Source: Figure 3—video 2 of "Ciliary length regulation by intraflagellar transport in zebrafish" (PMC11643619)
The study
The authors use transparent, living zebrafish to study intraflagellar transport (IFT), the process that carries material within cilia, in cilia of several cell types and lengths. They made a transgenic line, Tg(hsp70l:ift88-GFP), in which heat shock switches on Ift88, a component of the IFT complex, fused to GFP.

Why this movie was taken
It is one of a set showing different cilia in this line, here those of a neuromast. The fish are otherwise wild type, heat shocked at 37 °C for 4 h (at 24 hpf or 4 dpf; probably 4 dpf here), anaesthetised and embedded in agarose. Single panel, greyscale: bright signal is Ift88-GFP. Spinning-disk confocal, 60x objective, single focal plane, 200 ms exposures taken continuously; the clock runs from 0.00 to 47.76 s, so about 0.24 s per image. Some frames in the file are repeats. Scale bar probably 10 µm. The striped borders are not tissue and are probably padding from image alignment.

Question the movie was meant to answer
How is Ift88-GFP distributed along neuromast cilia, and does this change over time?

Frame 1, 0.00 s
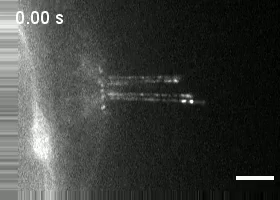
A neuromast is a lateral-line organ in the skin that senses water flow. Each of its hair cells carries one long kinocilium beside a bundle of shorter stereocilia; the kinocilia extend into a gelatinous cupula, which couples them to the moving water. Because cilia make no protein of their own, IFT trains must supply them. From work in other cilia, kinesin-2 carries trains from base to tip and dynein-2 returns them, with Ift88 part of the IFT-B complex. Ift88-GFP therefore marks the trains, and the movie asks whether they are spread along the shaft or gather somewhere, and whether that changes.

Here about four kinocilia project from the apical surface, roughly 20–26 µm long if the bar is 10 µm. Ift88 is loaded along their whole length as uneven puncta, consistent with discrete trains. It is most concentrated near the distal ends: one cilium holds two intense spots just short of a fainter tip, perhaps trains accumulating before turnaround. A row of puncta along the apical surface probably marks basal-body pools, some belonging to cells whose cilia lie out of focus. The bright spindle-shaped cell deeper in the tissue, of uncertain identity, has strong cytoplasmic signal. One frame cannot show direction or speed.

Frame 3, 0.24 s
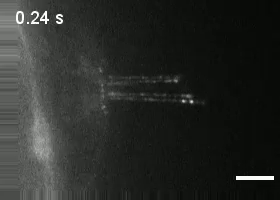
The IFT system shows no resolvable rearrangement over this quarter second. The two intense Ift88 accumulations near the end of the longest kinocilium keep their positions and their spacing of about 2 µm, and the fainter tip beyond them persists. Enrichment near the other distal ends and the row of apical puncta, probably basal bodies, are also retained.

This is too short an interval to call the accumulations parked. Train speeds differ widely between cilia, from about 0.2 µm/s in mouse olfactory cilia (PMC4284812) to 2–3 µm/s in Chlamydomonas (PMC5662288), which would give only about 0.05–0.7 µm here. Fast transport of these two spots looks unlikely, but slow movement or a pause before turnaround remains possible, as does exchange of Ift88 within a stable accumulation.

The deep cell loses more than a third of its signal in this single step, and the surrounding tissue and cilia dim with it. That is probably a change in illumination or display; cells could not degrade or export Ift88 that fast, and ordinary bleaching would be more gradual.

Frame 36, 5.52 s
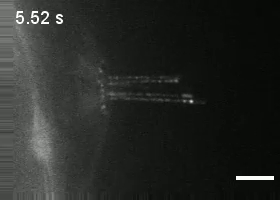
The kinocilia are running IFT in both directions while holding Ift88 near their ends. In one of the shorter cilia, puncta advance tipward at about 0.4 µm/s. In the longest, a train emerges just on the base side of the inner distal accumulation at about 2–3 s and runs toward the base at 1–1.4 µm/s; by 5.5 s it has covered some 3 µm. Faster return than outward movement fits dynein-2 and kinesin-2 trains, although the motors are not labelled.

The inner accumulation loses almost 40% of its peak signal, mostly in the first 3 s, while its outer neighbour loses about 10% and the deep cell still less. Bleaching alone therefore cannot explain the loss; Ift88 probably left on that departing train. The inner spot remains distinct, however, and creeps tipward by about 0.2–0.3 µm. The outer one stays in place about 3.5 µm short of the faint tip, so it is held there or continually refilled.

Distal enrichment in the other cilia and the apical row persist. The outer spot might mark a change in axoneme structure below the tip, but that is a guess.

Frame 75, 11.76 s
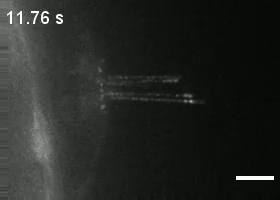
The long kinocilium continues to send Ift88 toward its base while its distal pool slowly changes. The train that left the pool earlier keeps moving, from about 16 to 7 µm from the base, at 1.2–1.5 µm/s. In the neighbouring cilium another return train covers about 9 µm at a similar speed, and tipward trains continue in the cilia at about 0.4 µm/s. The rearranged shaft puncta are therefore two-way IFT, not random flicker.

The outer distal spot has now held its position for almost 12 s, far longer than either kind of train would need to pass through, but it has lost more than a quarter of its height in this interval, more than the deep cell bleaches. The inner spot creeps tipward by another 0.4–0.5 µm with little loss, so the two now lie only about 1.4 µm apart. The pool is thus drawing together more slowly than free trains move, probably because arriving trains are held or remodelled there.

The neighbour's patch resolves into two puncta about 1.2 µm apart. The probable basal-body row stays put.

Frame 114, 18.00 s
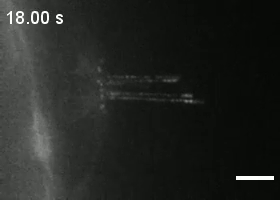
The kinocilia keep exchanging Ift88 between shaft and distal pool, and the balance within the longest cilium's pool is shifting. Its outer spot is still about 3.5 µm short of the faint tip but falls by over 40% in this interval, whereas the inner one holds almost steady, so by 18 s the two are about equal and read as a cluster about 2 µm long. Overall bleaching is only a few per cent here, so Ift88 has probably left the outer site, though a tilt out of focus could look similar.

In its neighbour, a tipward train reaches the base side of the pool at about 14 s, and a return train starts from the same place and runs baseward at about 1.3 µm/s. The pool itself keeps its two puncta and its length. Arrivals and departures roughly in balance would keep such a zone going. The earlier return train in the longest cilium approaches the base by about 18 s.

In the other cilia the enrichment reaches the visible end, so only the longest has a clear segment beyond its pool: a specialised tip, or another cilium slightly out of focus. The cilia stay straight with no visible length change, and the apical row holds its position.

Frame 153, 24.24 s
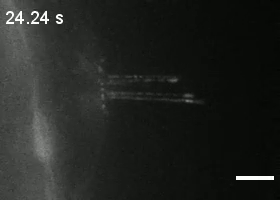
The kinocilia keep their distal zones, but the material within them is moving. In one of the two shorter cilia, the base-side punctum of the pool creeps tipward and joins the outer one by about 24 s, so the enriched stretch contracts from about 3.5 to 2 µm. The contraction is therefore at least partly tipward merging, not just loss to the base.

In the longest cilium the outer spot, which has not moved, continues to fade and is now only about half as strong as the inner one. The inner spot has come to lie about 1 µm on its base side and is now the main accumulation, some 4.5 µm short of the tip. Meanwhile a little Ift88 spreads from the outer spot into the faint segment beyond, moving tipward at only about 0.1 µm/s. What persists is thus a zone, not a fixed spot. The rest of the lost signal is unaccounted for.

Along the shafts, slow tipward trains continue, and the neighbour's return train runs on to about 5 µm from the base. The shaft puncta are dimmer and the deep cell's outline has softened, so slight defocus may hide some trains. The probable basal-body row stays in place.

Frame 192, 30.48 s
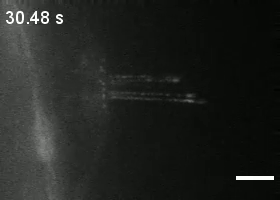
The kinocilia keep sending trains into their distal pools. The shorter cilium whose pool had contracted stays compact until about 28 s; then puncta appear on its base side, and the enriched stretch loosens to about 3–4 µm. A tipward train had been approaching that position at about 0.3–0.4 µm/s, so the loosening is probably an arrival, although its close neighbour contributes some of that signal. In the longest cilium the outer spot is no longer distinct after about 25 s. Its pool is now one dominant accumulation on the base side of the old spot, joined there by an arriving train, and the segment beyond remains visible. The fourth cilium's pool narrows from about 2 to 1.4 µm.

The other shorter cilium becomes dim between about 11 and 15 µm from the apical row, gradually rather than at once, while its proximal puncta persist and a faint end remains. Tipward trains vanish at the edge of this stretch around 26–28 s, so a travelling gap is unlikely; the shaft probably tilted out of focus there. The apical row dims only slightly.

Apical row and deep cell both shift outward by about 0.2–0.3 µm, so that displacement is tissue movement, not IFT.

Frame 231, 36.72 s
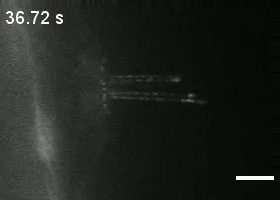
The kinocilia load and unload their distal pools by visible train traffic. In the longest one, a tipward train advances from about 18 to 20 µm from the apical row between 32 and 37 s, then stops at the base side of the pool, turning one dominant spot into a cluster about 3 µm long, still short of the faint tip. In its neighbour, a return train leaves the base side of the pool at about 31 s at roughly 1.3 µm/s, and the already narrow pool ends as one compact spot about 1.2 µm long. The shorter cilium with the loose pool also becomes compact again, while a return train runs down its shaft at a similar speed from about 32 s.

Because neighbouring pools lengthen and shorten while the tips hold position, a shared tissue movement is unlikely to explain this. Arrival of a train fits the lengthening; departures could explain the shortening, though merging within a pool would look the same.

The other shorter cilium regains faint puncta in its dim stretch. That fits the idea that this part had tilted out of focus, but refilling by trains is not excluded. The apical row stays in place with little change in contrast.

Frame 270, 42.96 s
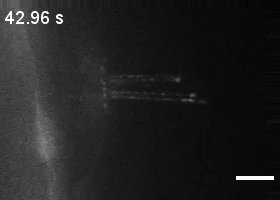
The kinocilia keep their distal Ift88 pools in place, and this interval brings little repacking at the ends but clear traffic along the shafts. The longest one still holds a cluster about 3 µm long, short of its tip: the train that arrived earlier stays at the base side of the pool for the whole 6 s. A free train would have covered more than 2 µm in that time, so it has been held there. The neighbour stays compact, and the shorter cilium with the tight terminal patch keeps it, shorter on the base side, so compact states can last several seconds.

Return trains run down the shafts of several cilia at about 1–1.4 µm/s, crossing tipward trains that move at about 0.3–0.5 µm/s. Because tipward trains are slower, they make up most of the puncta present at any moment.

A weak punctum shows at 42.96 s in the segment beyond the longest cilium's pool, nearer the pool than the end, but it barely exceeds the rest of the segment and is not a lasting feature. Some Ift88 may pass the holding zone, though a second cilium slightly out of focus could look the same. The probable basal-body row stays fixed.

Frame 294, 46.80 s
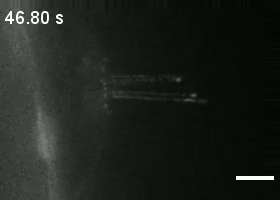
The kinocilia keep their distal Ift88 pools, and only the packing changes. In the longest one, the base-side punctum, held for several seconds, advances by about 0.8 µm over the last 2 s and closes up on the main accumulation, leaving a continuous patch about 2.6–3 µm long, still about 3.6 µm short of the faint tip. That advance is close to the 0.4 µm/s of tipward trains on the shafts, so a held train has probably resumed its run and joined the pool. The neighbour and the shorter cilium keep their compact terminal spots, so after almost 47 s, retention or continual refilling still explains the pools best.

The weak punctum beyond the longest cilium's pool has blended into an even, faint segment, so it was no lasting tip store. The pool is offset by roughly 0.2–0.3 µm to one side of that segment. This leaves open that two kinocilia overlap here, in which case the pool would lie at the end of one, as in the other cilia, rather than short of a specialised tip.

Shaft puncta are less distinct because image sharpness varies, but tipward and return trains still cross on the shafts.

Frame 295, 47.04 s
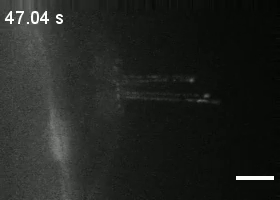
The neuromast moves as a single unit here, and the IFT system inside its kinocilia does not visibly change state. The deep cell, the apical row of probable basal bodies and all the ciliary tips shift outward together by about 3.4 µm within 0.24 s. That is roughly 14 µm/s, well above typical IFT speeds, and it carries the anchored structures along too, so it is not transport. A twitch or drift of the fish, or a failed image alignment, could produce it.

The cilia stay straight and keep their lengths and spacing relative to the apical surface, so there is no sign of hair-bundle deflection or growth. Measured from their own bases, the distal Ift88 pools stay where they were: compact terminal spots in two cilia, and in the longest a patch about 3–4 µm short of the faint tip. Shaft and apical puncta differ slightly in sharpness, but with the tissue displaced, a small focus change explains that as well as train movement does.

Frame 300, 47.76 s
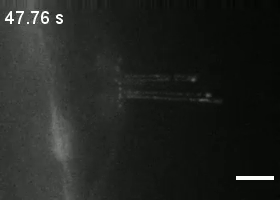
The neuromast holds its new position, with only about 0.5 µm of further shared outward drift, and its kinocilia end the movie with their Ift88 pools in place. Because the tissue does not spring back, a twitch with quick recoil is less likely than sustained drift or an alignment step.

Two cilia keep compact terminal spots, and the longest keeps a patch about 2–3 µm long, still some 3.5 µm short of the faint end. Both shorter cilia show a narrow Ift88-poor gap at about the same distance from the apical row, roughly 13 µm. Slow tipward trains would move such a gap only about 0.3 µm in this time, so its stillness proves little; that both cilia share it makes a slight bend out of focus more plausible than a chance space between trains.

Over nearly 48 s, Ift88 is unevenly distributed: punctate along the shafts, where trains move tipward at about 0.4 µm/s and return at about 1.2 µm/s, and enriched distally in lasting but changeable pools. Trains arrive at and leave these pools, so two-way IFT with distal holding explains the pattern well, but how much of each pool turns over is not measured.

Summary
Neuromast hair cells supply their kinocilia by IFT, because cilia make no protein themselves. From other cilia, kinesin-2 carries trains tipward and dynein-2 returns them. Ift88-GFP reports the IFT-B part of these trains.

At 0 s, about four kinocilia, 20–26 µm long, carry Ift88 as puncta along their shafts, with more near their distal ends. A row at the apical surface probably marks basal-body pools. Throughout, shaft puncta move both ways: tipward at about 0.4 µm/s and back toward the base at about 1.2 µm/s, if the bar is 10 µm. In the longest cilium the inner of two distal spots loses almost 40% of its peak by 5.5 s, as a return train departs, then creeps about 1 µm tipward; the outer spot stays put but drains away by about 25 s. From 32 to 37 s another tipward train arrives and is held at the base side of this pool, closing up with it by 46.8 s. The other two clear pools become more compact, from 2–5 µm early on to about 1.2 µm by 43 s, one of them loosening briefly near 30 s.

At 47.04 s the whole tissue shifts by about 3.4 µm, through movement or an alignment step, while the pools keep their places within the cilia. The abrupt early dimming is probably an illumination or display change; the later slow dimming is probably bleaching.

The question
The movie answers largely. Distribution is clear: Ift88 is punctate along the shafts and enriched in distal zones lasting nearly 48 s. The longest cilium's zone ends about 3–4 µm short of its visible end; the others hold theirs at or near the end.

Distribution also changes over time, through two-way traffic on the shafts and through repacking of the pools as trains arrive, merge and leave. Speeds vary widely between cilia: mouse olfactory cilia average about 0.2 µm/s tipward and 0.14 µm/s back (PMC4284812), Chlamydomonas flagella 2.1 and 3.0 µm/s (PMC5662288). The kinocilia lie between, and like Chlamydomonas they return trains faster than they send them out.

The fraction of each pool that turns over is not measured, and the motors are not labelled. Some trains are lost where the shafts leave focus.

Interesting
1. Tipward trains stop at the distal pools, sometimes for several seconds, and return trains start from their base side. In Chlamydomonas, trains split and mix at the tip before returning, with remodelling taking about 1.3 s (PMC5662288); these pools could be a slower or larger version of that turnaround. The holding is fairly certain, the remodelling is not. Photobleaching one pool while following incoming trains would measure turnover.

2. The longest cilium has a faint segment beyond its pool, set slightly to one side, and a little Ift88 seems to spread into it at about 0.1 µm/s as the outer spot drains (about 14–30 s). It could be a specialised tip, perhaps with altered axoneme structure; zebrafish kinocilia do have distinct protein domains along their length (PMC10299642). A second overlapping kinocilium is the alternative. Confidence is low. Z-stacks with a membrane and a tubulin-modification marker, or electron microscopy, would decide.

3. The shorter cilia have Ift88-poor stretches: one is dim at about 11–15 µm from about 27 s, and both show a narrow gap near 13 µm at 47.76 s. Tipward trains disappear at the edge of the dim stretch, so a bend out of focus is most likely. Confidence is moderate. Fast volumetric imaging with a second, uniform ciliary label would show whether the shaft leaves focus.

